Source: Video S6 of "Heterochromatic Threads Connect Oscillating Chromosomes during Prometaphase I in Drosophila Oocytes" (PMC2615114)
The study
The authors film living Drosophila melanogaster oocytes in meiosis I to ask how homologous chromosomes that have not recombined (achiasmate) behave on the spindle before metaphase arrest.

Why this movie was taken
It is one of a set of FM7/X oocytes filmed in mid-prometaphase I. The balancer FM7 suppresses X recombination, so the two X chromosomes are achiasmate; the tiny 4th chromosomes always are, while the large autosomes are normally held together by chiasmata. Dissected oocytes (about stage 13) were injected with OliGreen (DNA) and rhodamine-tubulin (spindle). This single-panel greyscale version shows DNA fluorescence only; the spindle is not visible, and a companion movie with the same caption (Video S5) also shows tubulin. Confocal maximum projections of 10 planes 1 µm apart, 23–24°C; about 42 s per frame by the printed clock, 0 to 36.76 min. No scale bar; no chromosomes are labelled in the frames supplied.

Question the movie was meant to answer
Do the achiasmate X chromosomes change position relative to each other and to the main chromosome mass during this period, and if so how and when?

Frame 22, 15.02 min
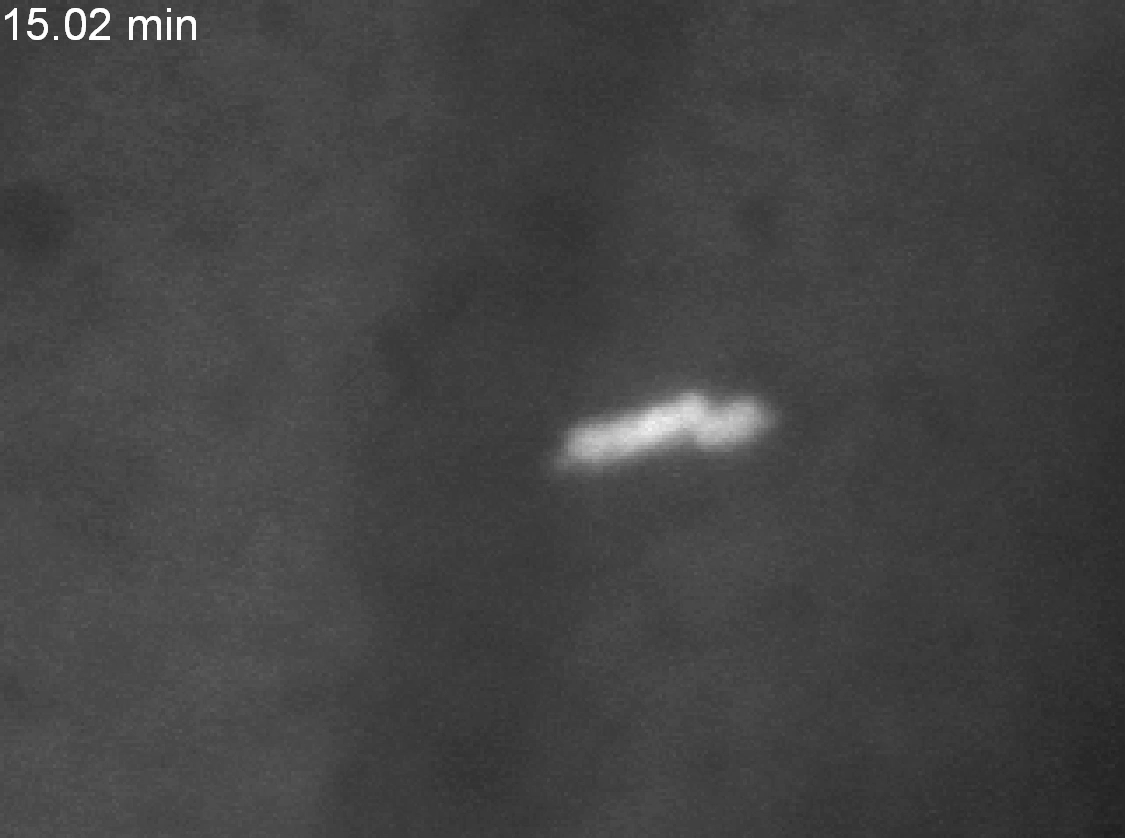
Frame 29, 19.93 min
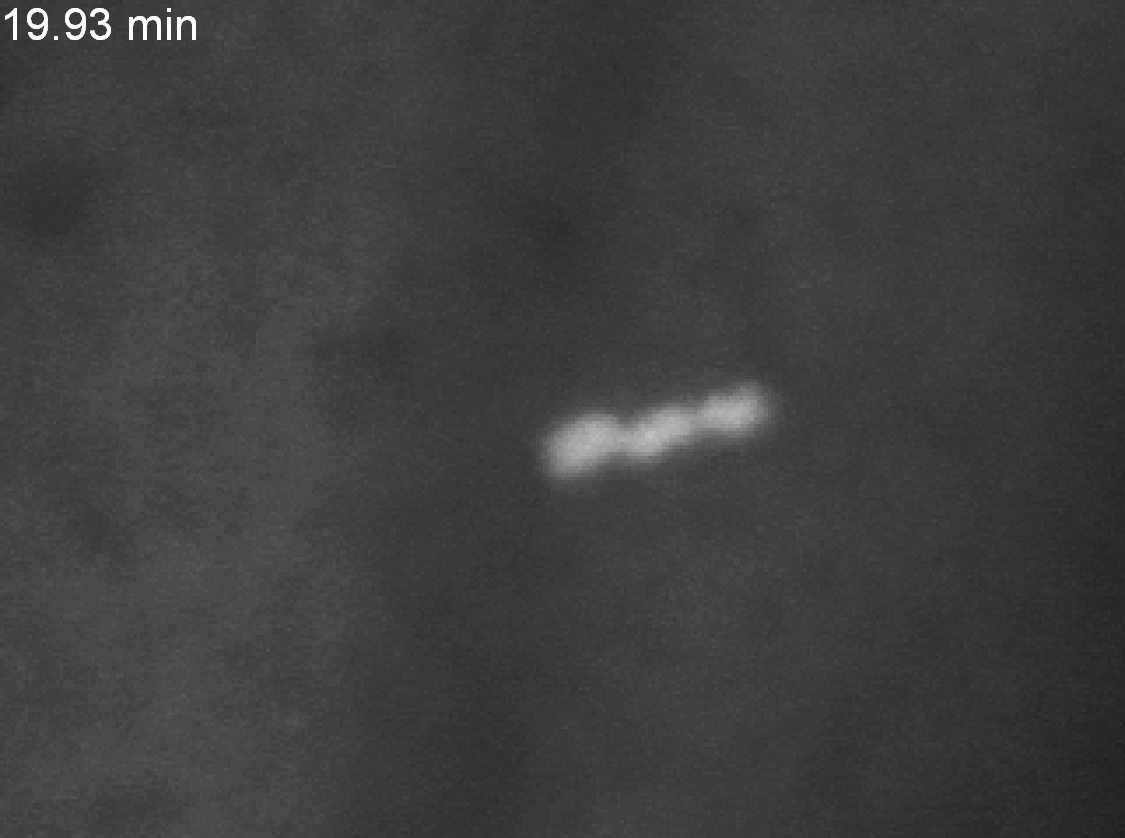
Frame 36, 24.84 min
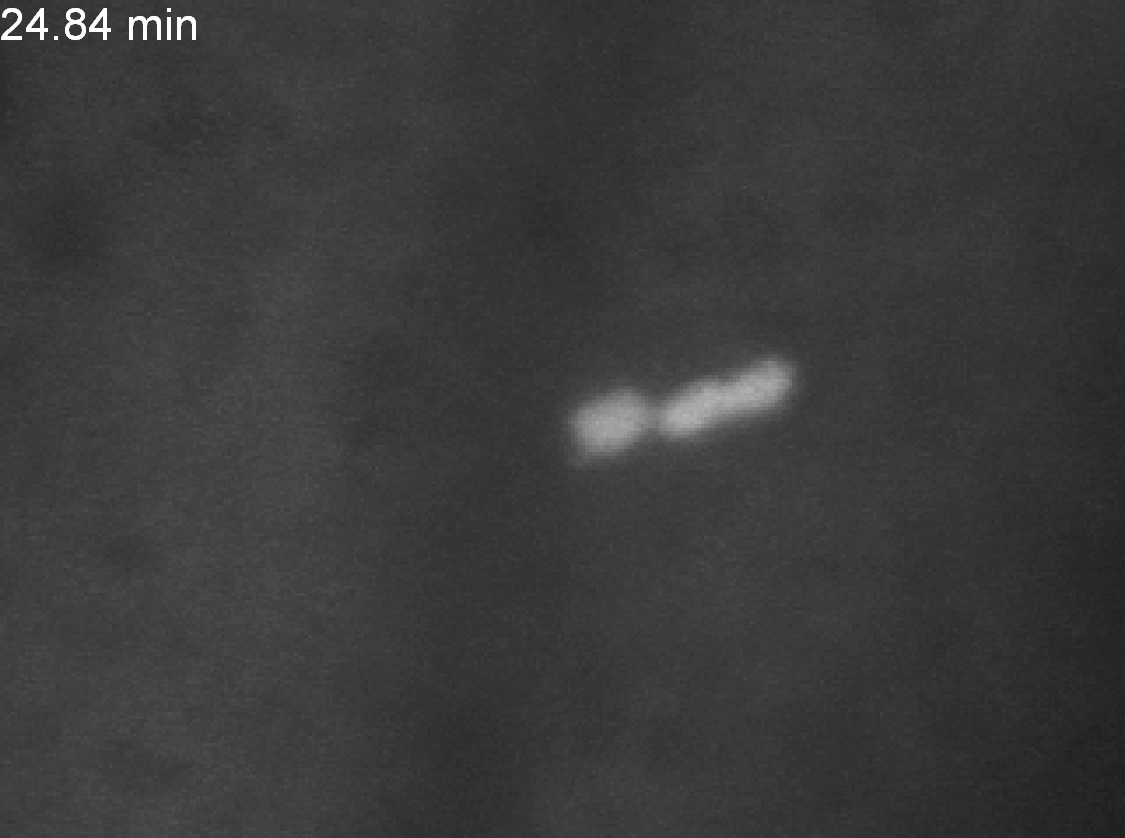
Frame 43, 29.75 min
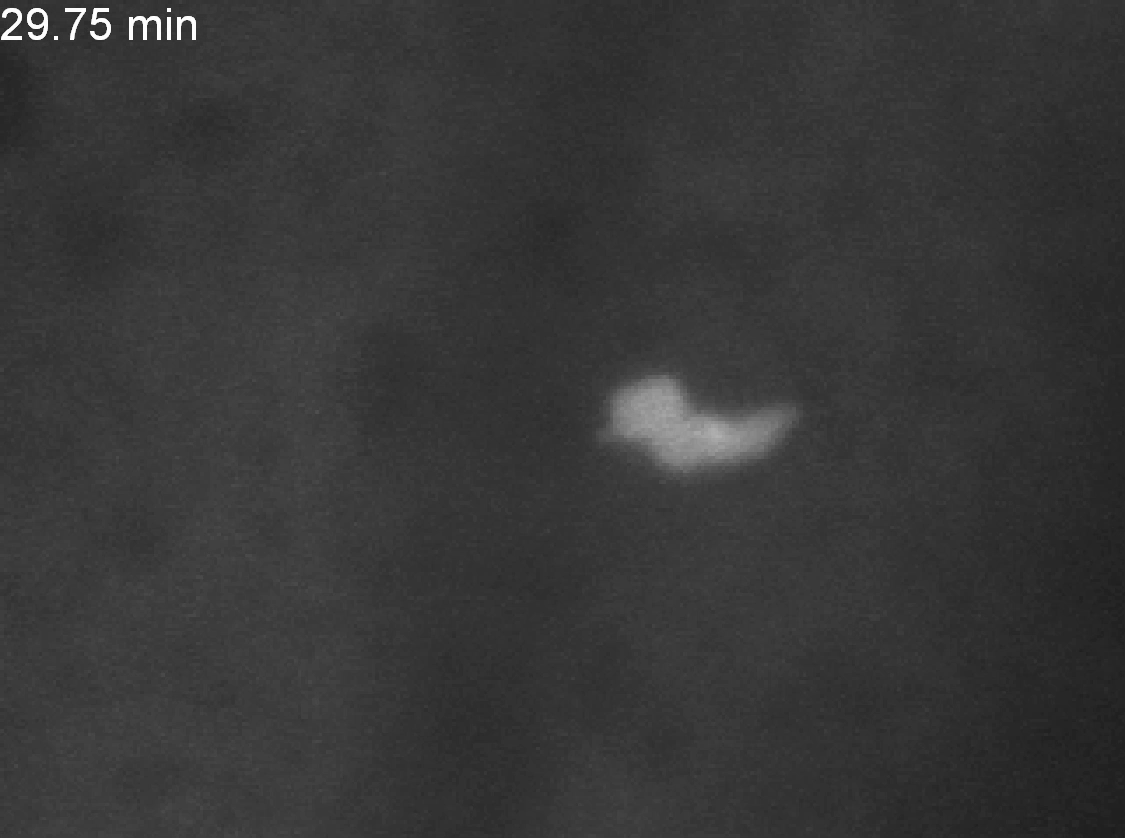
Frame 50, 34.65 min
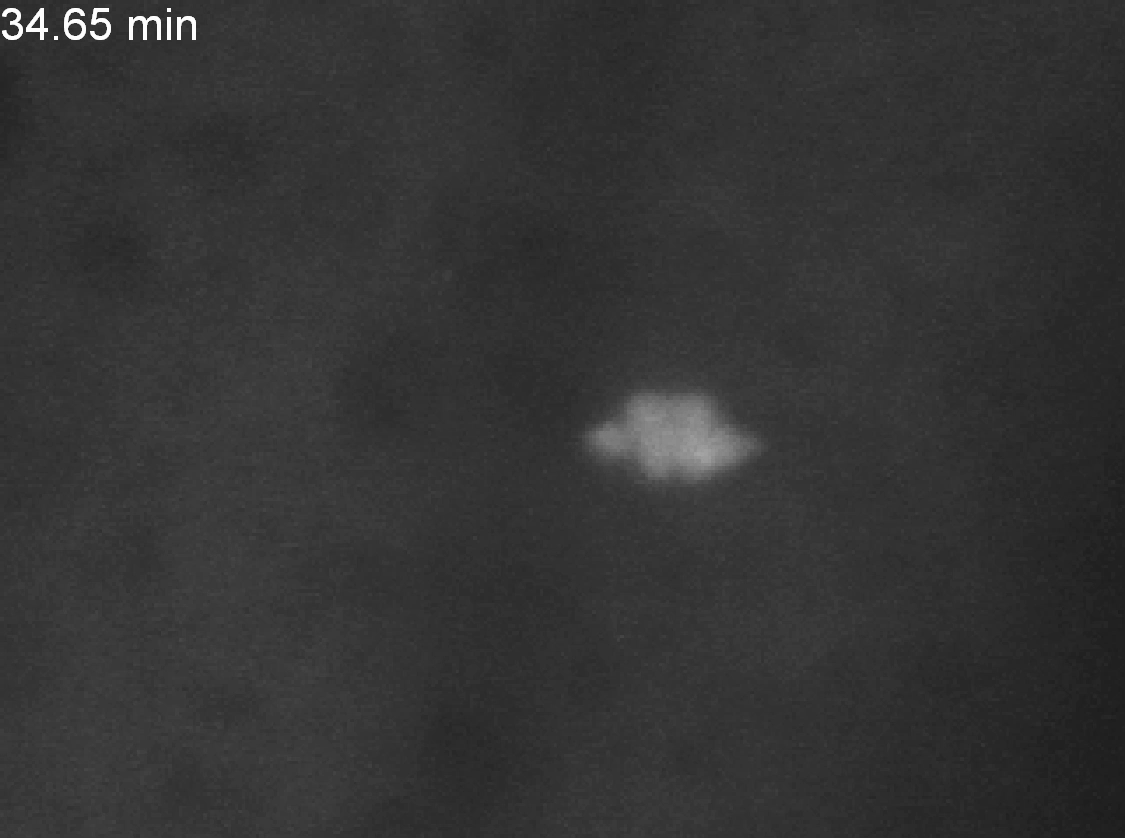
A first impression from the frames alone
The bodies change from end-to-end to side-by-side by sliding past one another. Seen: three bodies lie in line at 18.53-24.84 min. From 26.94 min the array kinks, the large body shifts sideways and overlaps its neighbour (28.35-31.15 min), and at 32.55 min the DNA is a block of two tiers with a cleft between them. Inference: much of the shortening may be repacking, with bivalents moving from in series to side by side, rather than condensation of each chromosome. This would be a distinct physical route into the congressed mass, one in which whole bivalents must pass each other across the spindle. The DNA shares in the notes fit two autosomal bivalents plus an X pair, but projection makes that assignment a guess.

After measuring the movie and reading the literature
Slipped fly chromosomes slide back side by side
In one fly egg, paired chromosomes strung out in a row along the division spindle came to lie alongside each other in about six minutes, which looks like the undoing of a 'slippage' the authors already describe and count.

Two limits come first. The movies are flat projections without chromosome labels, so neither body volume nor identity can be tested, and nothing here tests what moves the chromosomes. The full event was seen in 1 of 5 oocytes viewed.

Within those limits the rearrangement is real. Between 25.5 and 32 min three DNA bodies in a row become a two-tiered block. The left body's offset from its neighbour along the spindle falls from 77 to 2 px, while the offset across it rises from 18 to 43 px, in all 12 versions of the fit. The bodies also get smaller in outline, by 21% and 13%, so some compaction or depth overlap takes part; it cannot by itself bring the centres into register. Projected spindle length is 10-15% lower after frame 36, then shows no downward trend during the event, and the block is wider than the chain was. A chain merely turned end-on is therefore unlikely. The spindle does bend and turn in the same minutes, so passive buckling cannot be separated from sliding.

The first reader's biology needs narrowing. The chain is not the usual starting point: at the start the bodies overlap sideways more, and string out only after the X-sized body rejoins. Of four other oocytes opened, only Video S7 shows such a chain, and it shortens without becoming a block by 40 min. S3, S4 and the X/X oocyte S13 show none. This is not a general route into the chromosome mass, and no body is seen to pass another.

The source paper already explains the row. It reports autosomes that 'slip' apart in 11 of 16 oocytes with both Xs on one side, and Figure 4 shows the three bodies in line. It adds that slippage was typically absent with the Xs at the midzone, which fits this oocyte only loosely. A later paper names autosomal slippage and finds it rarer at metaphase, implying recovery. For this movie the text mentions only the Xs returning and taking opposite sides. None of the figures opened shows this oocyte by its caption.

I put 0.8 on slipped autosomes regaining overlap, with identities inferred from DNA share and the authors' account. What is left as new is one timed example, about six minutes, of a published slippage reversing.

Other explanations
1. Spindle tilt alone, chain seen end-on: about 0.07. For: in-plane turn and bend, DNA area dip at frames 45-47, and a 10-15% lower spindle length after frame 36, so some tilt or depth overlap is likely. Against: the chain shortens by about 45% while spindle length shows no downward trend over frames 37-46; the block (98 px) is wider than the chain (60 px); small dots remain at opposite ends of the block at frames 46-47.
2. Shortening of each body in place as the main cause: about 0.05. For: left body area -21%, middle -13%, the right body tapers. Against: the left-middle centre offset along the spindle goes to about zero while a 43 px offset across it appears.
3. Passive buckling as the spindle bends: cannot be separated from active sliding, about 0.2 as a contributing cause and compatible with the best explanation. For: kink and bend coincide. Against: the block persists through frame 53, when the spindle axis has turned back.
4. Different body identities (for example the middle body being the X pair): about 0.1. It would make this X-autosome repacking rather than autosome realignment.
5. A distinct route used by congressing chromosomes in general: under 0.05. Against: no chain in 3 of 4 other oocytes, no completion in the fourth.

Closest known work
Nearest: PMC2615114 (source, opened in part): describes and counts autosomal slippage. Same in-line state; the return to side-by-side is not described in the passages read.
PMC3154956 (opened in part): names 'autosomal slippage'; 25/60 gamma-tub37C P162L prometaphase-enriched versus 3/39 metaphase-enriched oocytes, wild type 2/44 versus 0/47. It says live mutants can lose and regain wild-type spindle and chromosome morphology. Recovery is thus implied in populations and stated generally; I did not find a timed slide-back of slipped bivalents.
PMC4321026 (opened in part): two fixed oocytes with the major autosomes split into separate masses; cites slow congression.
PMC2631148 and PMC4207608 (opened in part): congression to one mass; no slippage found.
Gilliland et al. 2009 Dev Biol, the main congression paper, did not appear in the search and was not read.
Left as new: one timed example (about 6 min) of slipped bodies regaining overlap.

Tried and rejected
End-on tilt alone: tested with tubulin length at several cuts and DNA width; not enough, though partial tilt is not excluded. Condensation in place: tested with fitted body areas; a real but minor 13-21% shrinkage, so my earlier statement that body size is nearly unchanged is withdrawn. Repeated frames and clipping checked. Tubulin segmentation at frames 15-32 was contaminated by a nearby patch, so axis angles there are approximate and early spindle widths were not used. First-frame aspect values of S7 and S13 are segmentation failures and not used. The three-body fit after frame 48 no longer follows defined bodies; the left share jumps to 0.44 at frame 45, so fits from 45 on are weaker.

